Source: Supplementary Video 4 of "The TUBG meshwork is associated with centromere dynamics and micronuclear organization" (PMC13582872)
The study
The authors use live and fixed imaging of human cells to study γ-tubulin (TUBG) and centromeres outside mitosis, including under drug-induced stress. One part compares TUBG altered at serine 131: Ser131Ala, which cannot be phosphorylated there, and Ser131Asp, which mimics phosphorylation.

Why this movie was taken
It is the Ser131Ala example. Live U2OS osteosarcoma cells stably express an shRNA that lowers endogenous TUBG and mCherry-CENP-A, a centromere marker (magenta). They transiently express TUBG-GFP Ser131Ala (green). The line's name suggests it may also carry shRNA-resistant TUBG-GFP; the legend does not settle this. Cells were filmed on a confocal microscope during treatment with 5 µM cisplatin, a DNA-damaging drug. Each frame is a maximum intensity projection of a Z-stack (planes 1 µm apart), so depth is collapsed. Stacks were taken every 2.5 min; the file has 121 frames. It is a single merged two-colour view; the first and last frames show no clock, scale bar or labels.

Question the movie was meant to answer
How is the Ser131Ala form of TUBG distributed over time, and how does that relate to the centromere marker?

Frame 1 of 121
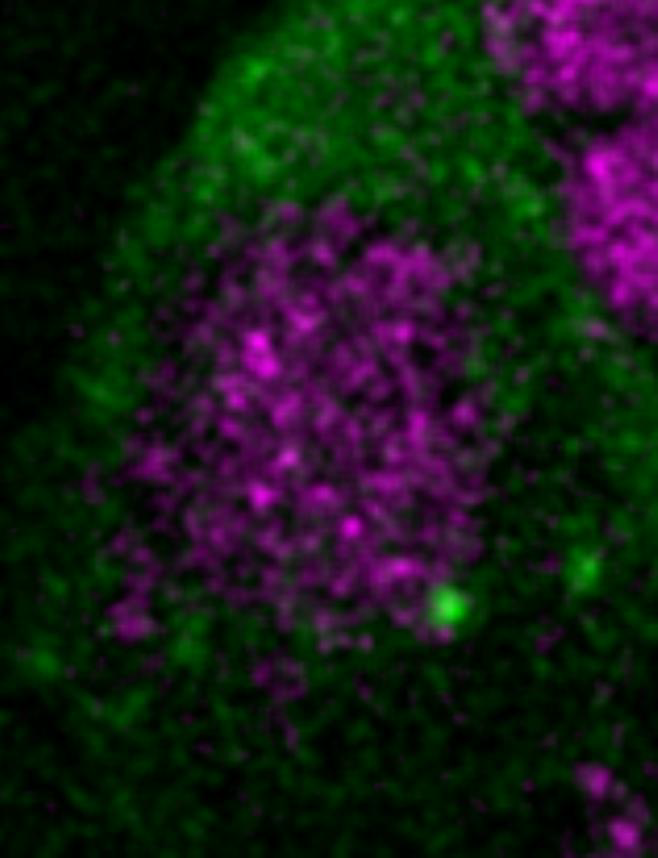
The system is an interphase U2OS cell, in which two structures that meet during mitosis are still apart. γ-Tubulin works in ring complexes that template microtubules, most densely in the material around centrioles, with further pools in the cytoplasm and, as known from other work, the nucleus. CENP-A replaces histone H3 in centromeric nucleosomes and marks where kinetochores will assemble. Earlier studies link Ser131 phosphorylation to control of centrosome duplication; Ser131Ala cannot receive that phosphate. Cisplatin crosslinks DNA, stalling replication and activating checkpoints, so the movie asks where this mutant resides under damage and whether it associates with centromeres.

The central cell has an intact-looking nucleus, with a few CENP-A foci, probably centromeres, above a grainy nucleoplasmic signal. Mutant TUBG is mainly cytoplasmic, richest on one side of the nucleus and weak over it. It also concentrates in one compact focus at the nuclear margin, probably the centrosome, so losing this phosphosite does not appear to prevent focal assembly. A fainter focus farther out could be another centrosome, possibly a neighbour's, or an aggregate. CENP-A signal lies beside the main focus, but the collapsed depth cannot show contact. Neighbouring nuclei carry more mCherry-CENP-A, suggesting uneven expression.

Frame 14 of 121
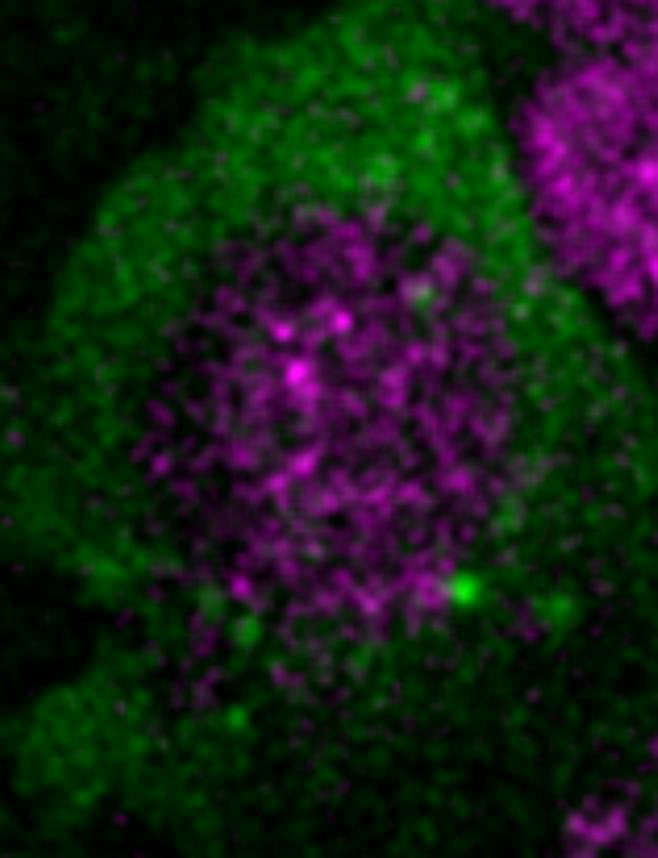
The cell stays in interphase over these roughly 32 minutes, and Ser131Ala TUBG keeps its compact focus docked at the nuclear margin as the nucleus shifts and rounds slightly. That persistence favours a centrosome over a passing cluster. The focus lengthens early, then becomes compact again; a centriole pair turning in the projection could do this, as could pericentriolar material changing shape, so it is not evidence of duplication.

The fainter second focus also persists. Its distance from the first only wavers for about 22 minutes, then shrinks by about a quarter in the last 10. Motor-driven movement along microtubules or shape change of the cell could bring them together, but its identity remains open. Two smaller TUBG puncta lie between the nucleus and the upper neighbour; the one nearest the neighbour lasts about 17 minutes before fading, so these are clusters with some lifetime rather than momentary flicker.

The cytoplasmic pool extends farther around the nucleus, probably because the cell is spreading. Mutant TUBG does not visibly build up in the nucleus or on the few distinct CENP-A foci. CENP-A signal still borders the main focus, but broad nuclear signal there makes a specific centromere link uncertain.

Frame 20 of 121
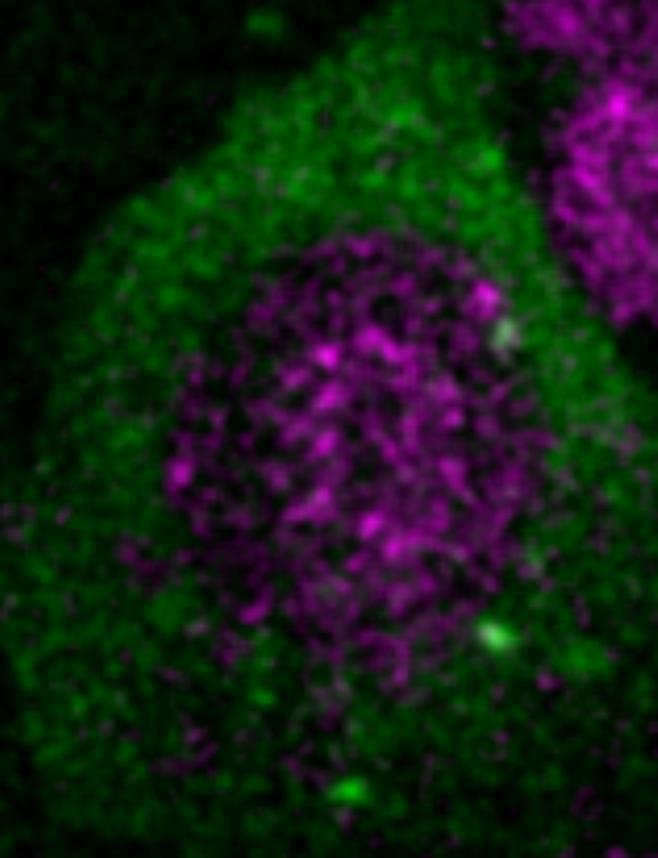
The mutant TUBG keeps its probable centrosome at the nuclear margin over these 15 minutes, the focus travelling with the nucleus as it shifts. In other cells, LINC complexes and microtubules couple the two, a likely explanation here. The fainter companion focus keeps roughly the same spacing, so its earlier approach has not continued.

Ser131Ala TUBG also forms smaller foci elsewhere. One becomes distinct in the cytoplasm below the nucleus and stays for about 7.5 minutes, so not every small punctum is fleeting; it could be a γ-tubulin cluster or an overexpression aggregate. Another is traceable just inside the opposite nuclear edge in every frame, with a CENP-A spot repeatedly next to it. There and at the main focus, the two signals sometimes overlap, but flicker, noise and collapsed depth leave centromere contact unproven.

The cytoplasm fills the notch beside the nucleus, consistent with spreading. The nucleus still excludes most mutant TUBG, with no visible cisplatin-associated accumulation so far.

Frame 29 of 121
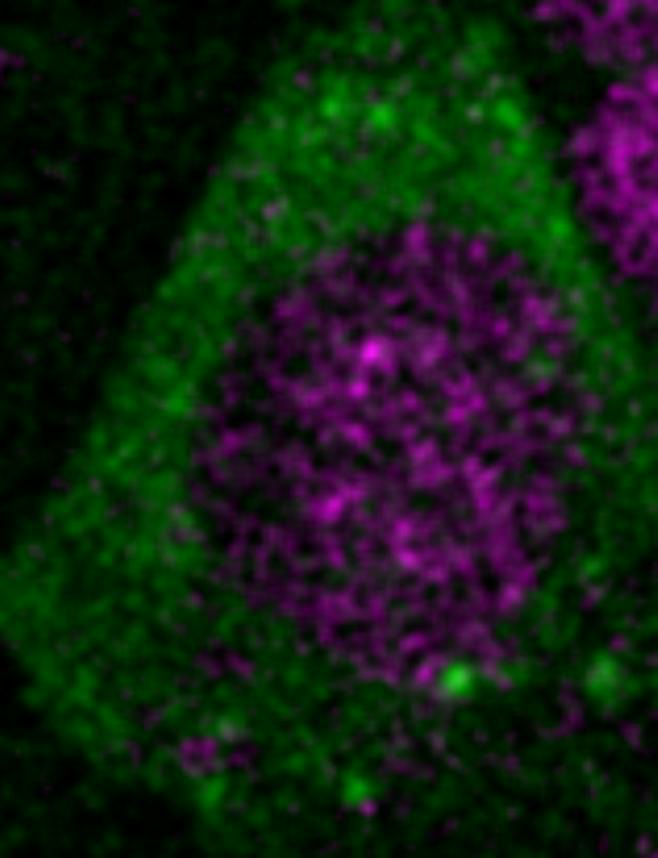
The cell pulls in its margin on the lower flank over about 22 minutes, leaving a tapered outline. Rather than continued spreading, it is now reshaping, perhaps through detaching adhesions and actomyosin contraction; nothing here ties this to cisplatin.

The probable centrosome stays close to its companion for about 15 minutes, then slides along the nuclear margin while the companion stays nearly still. Most of the slide happens in one 2.5-minute step, covering about a seventh of the nucleus's length, and the gap widens by roughly 60%. Motors pulling on microtubules could do this. Two separating centrosomes are possible, but the cell remains in interphase and the companion's identity is still open.

Ser131Ala TUBG keeps other foci too. The punctum below the nucleus persists across nearly the whole interval, making it a longer-lived cluster than the last note implied, and several more dot the upper cytoplasm. The fainter focus at the opposite nuclear edge also stays, now projecting just inside the outline with some CENP-A signal; it could lie within, above or below the nucleus. Most CENP-A foci gain no visible TUBG.

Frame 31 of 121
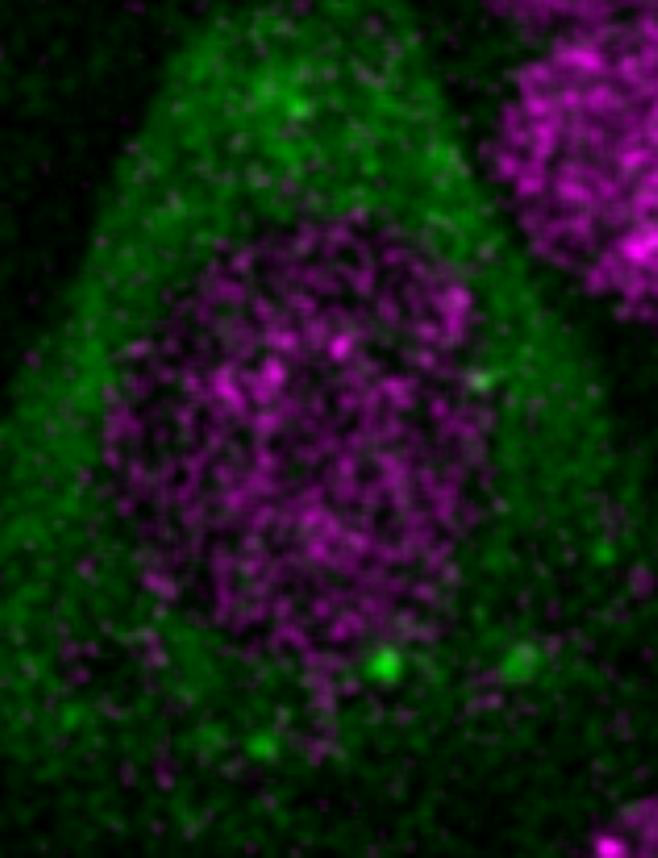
Ser131Ala TUBG keeps its main assemblies over these 5 minutes. The whole field, neighbouring nuclei included, shifts sideways in the last step, so that displacement is probably mostly stage drift rather than migration. Relative to one another, the probable centrosome and its companion hold nearly constant spacing, so the recent widening has paused.

The fainter focus on the opposite side of the nucleus moves stepwise from just inside the projected outline to the rim, ending with CENP-A signal overlapping it. A structure on the nuclear envelope carried to the edge as the nucleus turns or changes shape would explain this, and it weakens the case for a deep intranuclear cluster. A centromere at the nuclear periphery could be beside it, but the match is too brief and small to establish contact.

The cluster below the nucleus moves closer to it, mainly in the first step, and briefly overlaps CENP-A signal. Upper cytoplasmic puncta change between frames, so most are transient. The brighter CENP-A foci inside the nucleus still gain no evident TUBG.

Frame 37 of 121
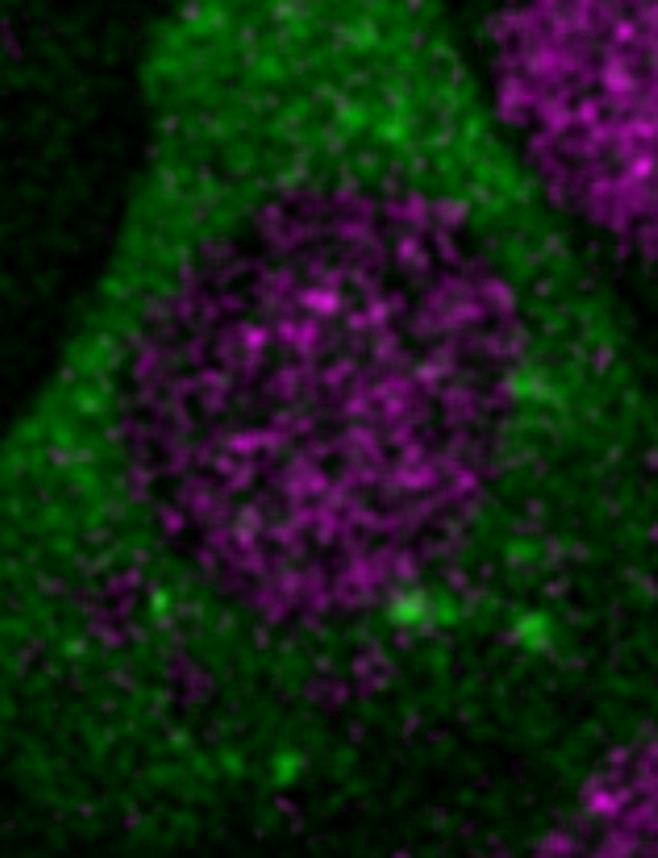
Ser131Ala TUBG keeps its probable centrosome docked at the nuclear margin over these 15 minutes, but the focus repeatedly stretches toward its companion and ends with a fainter second lobe. Two centrioles of a pair, now side by side in the projection, would fit this, as would a pericentriolar fragment; it does not show duplication. The companion, after a slight approach, becomes more compact and nearly as bright as the main focus. It may have gathered TUBG, or the flicker seen throughout may exaggerate the change.

The focus on the opposite rim fades midway and brightens again at much the same place, mostly without the CENP-A overlap seen earlier, which weakens a stable centromere link. The cluster below the nucleus reverses its approach and moves away, so it is probably not anchored there.

The cell draws in the flank away from the upper neighbour, leaving it concave, consistent with continued contractile reshaping. The nucleus still shows no TUBG build-up.

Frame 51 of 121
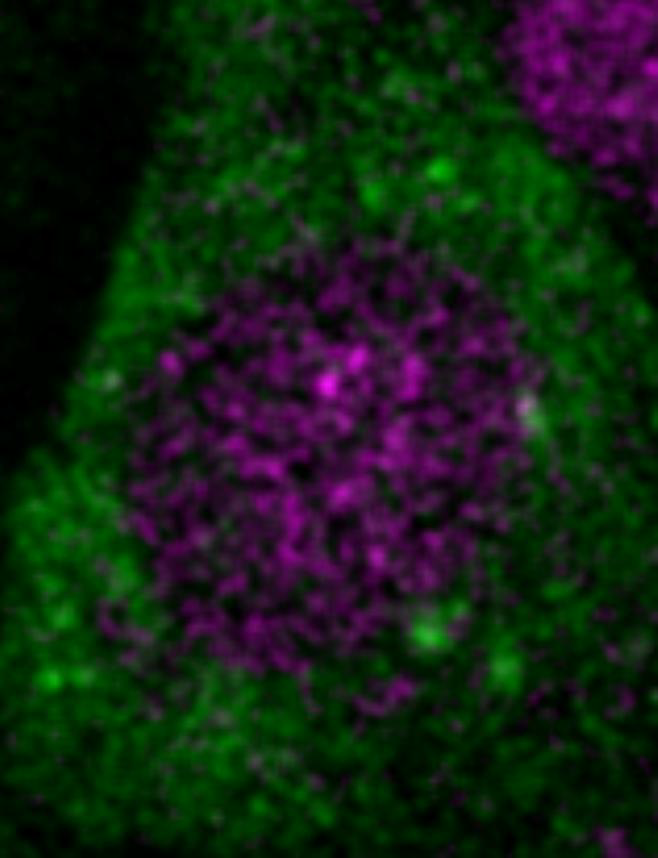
The cell keeps its probable centrosome docked at the nuclear margin while the companion closes in. Their gap is roughly stable for about 22 minutes, then shrinks by about 40% within the next 10 minutes, before levelling off. Dynein pulling on microtubules could gather the foci, as could the reshaping cell. This reversal argues against steady centrosome separation.

Ser131Ala TUBG stays in the focus on the opposite nuclear rim throughout, brightening and dimming, and CENP-A signal overlaps or borders it midway and again at the end. That reopens a possible centromere link, although a peripheral centromere above or below the focus would look the same. A small group of brighter CENP-A foci inside the nucleus keeps a similar arrangement, supporting real centromeres, yet gains no evident TUBG.

In the lower cytoplasm, TUBG clusters become a pair and then fade, while puncta above the nucleus last several minutes. The concave flank straightens late, so the earlier contraction was not progressive; the cell remains in interphase.

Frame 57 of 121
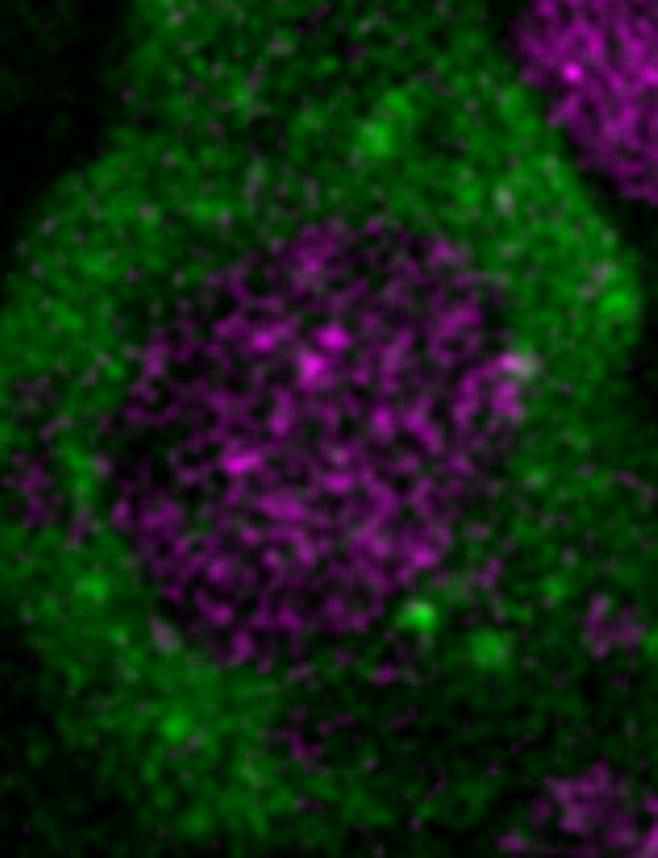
Ser131Ala TUBG stays at the focus on the opposite nuclear rim for another 15 minutes, with CENP-A signal overlapping or directly beside it in every frame. This is the longest run of overlap so far and strengthens the case for a lasting structure there, perhaps at a peripheral centromere. Late on, the focus slips a little along the rim relative to the inner CENP-A foci, as a turning or deforming nucleus could explain. mCherry signal also forms patches outside the nucleus, so overlap alone cannot identify a centromere. The brighter inner CENP-A foci still gain no clear TUBG.

The probable centrosome stays docked and its spacing to the companion is nearly constant, so their approach has stopped.

The cell bulges out its upper free flank within the last 2.5-minute step, while its lower flank draws in. Both nuclei shift together in that step, so stage drift supplies part of the bulge and all of the apparent narrowing beside the upper neighbour. The flank advances more than twice as far as the nuclei, and the lower flank moves against the drift, so protrusion with retraction elsewhere is real. The cell remains in interphase.

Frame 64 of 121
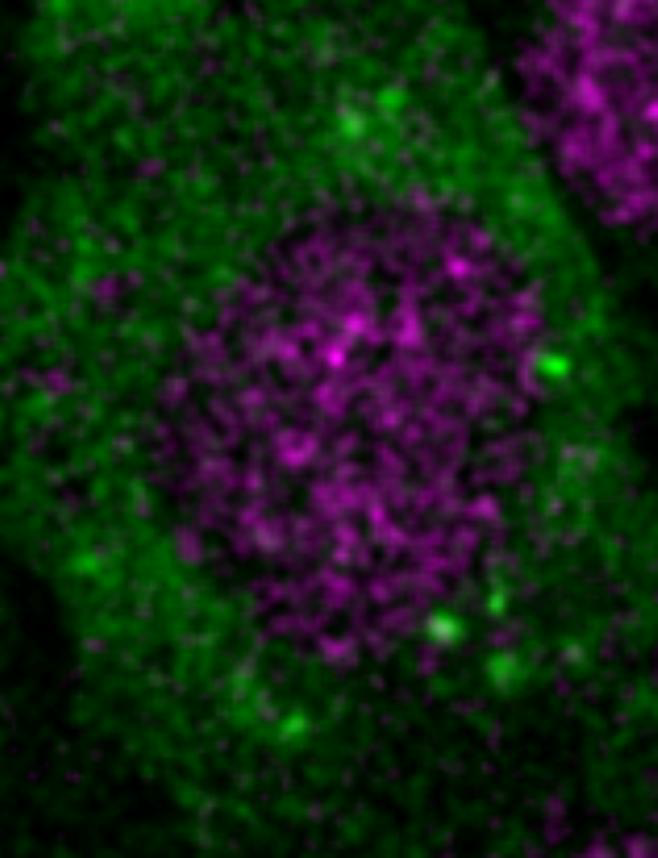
Ser131Ala TUBG keeps the focus on the opposite nuclear rim for another 17.5 minutes, so the structure there is clearly lasting. Its relation to CENP-A changes: early overlap gives way to a compact, brighter focus just outside the nuclear outline, with CENP-A signal only bordering it. That favours a TUBG assembly on the outer face of the envelope and weakens the peripheral-centromere reading in the last note, although collapsed depth still hides its true position.

The probable centrosome and its companion hold their spacing. A third, intermittent punctum appears beside them, perhaps a pericentriolar satellite or fragment. CENP-A signal overlaps the main focus at the end, too briefly to show contact.

A cluster in the lower cytoplasm moves toward the nucleus over about 12 minutes, then fades. It outpaces the nucleus's own shift, so dynein transport is plausible. A pair of puncta above the nucleus largely persists.

The cell fills the notch on its upper free side within one 2.5-minute step, while its lower flank retracts. It remains in interphase.

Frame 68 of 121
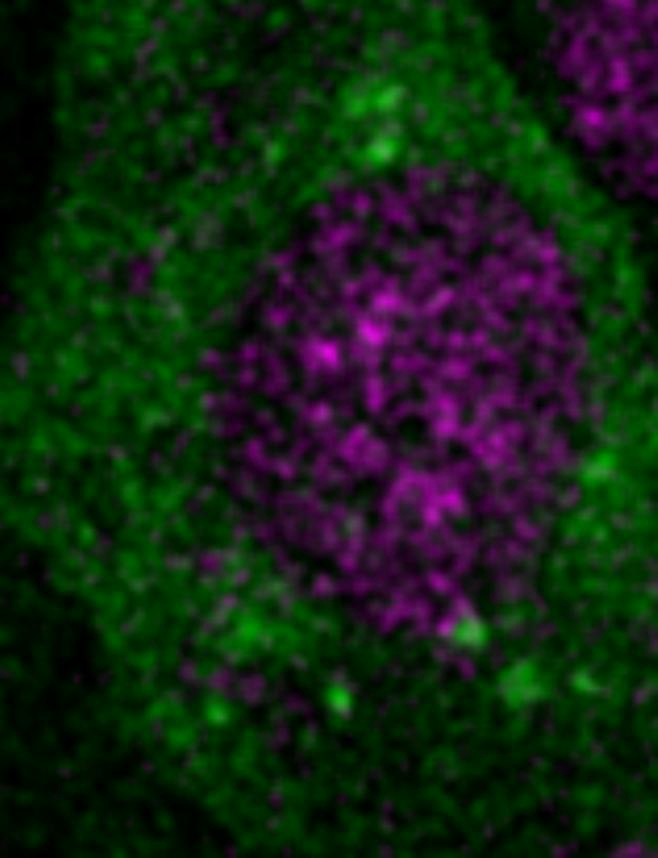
Ser131Ala TUBG's focus on the opposite nuclear rim now travels along the envelope toward the probable centrosome. It covers roughly a quarter of the nucleus's length in 10 minutes, with the largest step last, while the nucleus shifts the other way. The inner CENP-A foci, though hard to match between frames, show no rotation that would carry it there. It therefore probably sits on the cytoplasmic face, moved by dynein along microtubules or by perinuclear flow. It stretches into two lobes, then ends fainter and broader, either dispersing or leaving focus. CENP-A signal borders it early but not at the end, further weakening a stable centromere link.

The probable centrosome stays docked and keeps its spacing to the companion. The third punctum beside them comes and goes again, as a satellite might. The cluster below the nucleus persists and moves sideways with it. Neighbouring nuclei shift the same way, so some of this motion is probably drift. The nucleus still gains no clear TUBG.

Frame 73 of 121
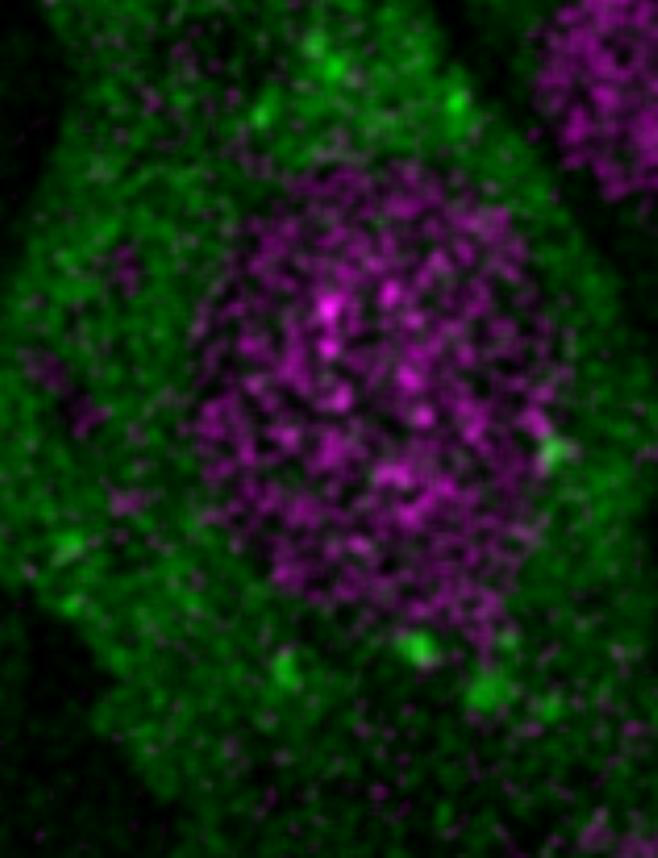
Ser131Ala TUBG's focus on the opposite nuclear rim stops travelling toward the probable centrosome over these 12.5 minutes. It tightens, broadens, then tightens again while their separation wavers or slightly widens, so the last note's possible dispersal was probably a reversible change in shape or focus. In the last three frames, CENP-A signal lies just inside it, and in the final two a distinct spot keeps nearly the same offset. This partly revives a link with a peripheral centromere, but side by side rather than coincident, as two structures across the nuclear envelope would look.

The probable centrosome and companion keep their spacing. In the last step they shift with both nuclei, mostly stage drift.

A TUBG pair above the nucleus moves away from it while the nuclear edge stays put, mainly over the first four steps. Kinesin transport or cytoplasmic flow could do this. More puncta appear nearby at the end, too briefly to count as lasting clusters. The cell remains in interphase, and its inner CENP-A foci gain no clear TUBG.

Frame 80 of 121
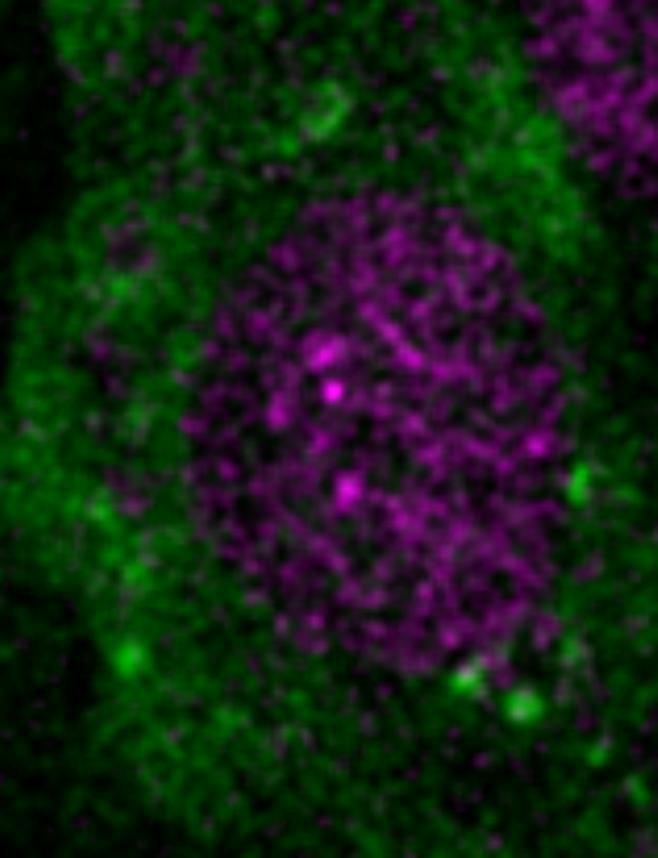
Ser131Ala TUBG's probable centrosome slides along the nuclear margin toward its companion, reducing their gap by about a third over the first 12.5 minutes before it partly reopens. The nucleus shows little matching sideways shift, so microtubule-based pulling or local cytoplasmic movement is more likely than drift alone. The companion again becomes as bright as the main focus, but this does not establish centrosome separation or duplication.

The focus on the opposite rim briefly stands clear of the nuclear outline, then returns. That supports a cytoplasmic structure loosely tethered to the envelope. CENP-A signal beside it comes and goes, ending separated by a gap, which weakens the last note's partly revived centromere link. A pair of inner CENP-A foci keeps its arrangement and gains no clear TUBG.

Puncta above the nucleus give way to a broader, finally curled cluster, perhaps by regrouping. The dark gap beside the upper neighbour closes late, probably as either cell spreads. The cell remains in interphase.

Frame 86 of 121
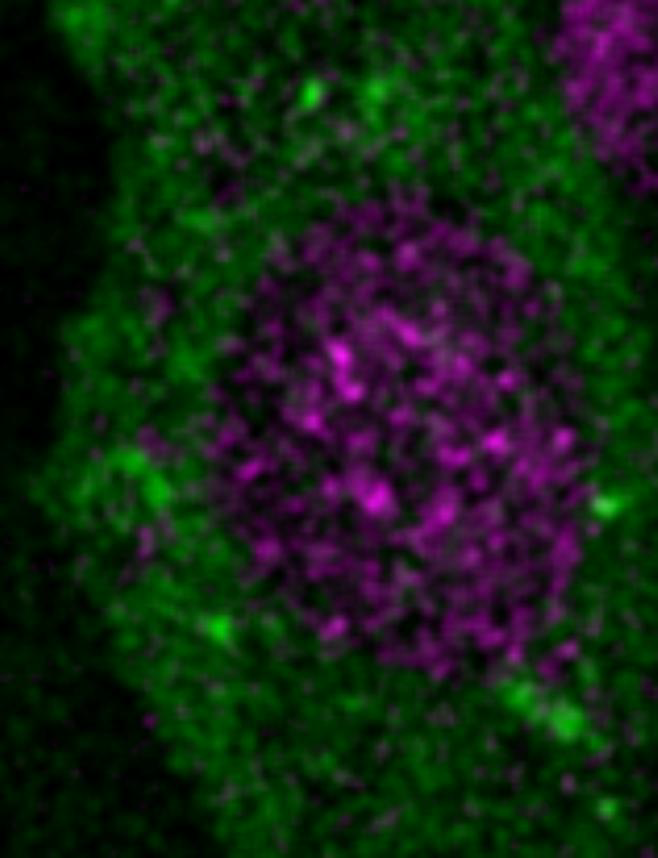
Ser131Ala TUBG is regrouping mainly in the cytoplasm over these 15 minutes, while its longest-lived assemblies hold position. The curled cluster above the nucleus stretches into a faint thin streak about midway, then gives way to separate compact puncta. Small γ-tubulin clusters strung along a microtubule could look like this, as could a short γ-tubulin filament of the kind reported in other work. On the free flank, a curved chain of TUBG gathers in the second half and persists.

The free flank retracts, mostly in the last two steps. A cluster near it moves toward the nucleus, well beyond the nucleus's own shift; dynein transport, or being carried by the contracting cytoplasm, could explain this.

The probable centrosome and companion keep their spacing until a slight late narrowing. The docked focus dims and spreads toward its brighter companion, but projection and flicker prevent calling this a merger. The rim focus stays just outside the nuclear outline; CENP-A signal overlaps it only at the end. The inner CENP-A foci keep their grouping without clear TUBG, and the cell remains in interphase.

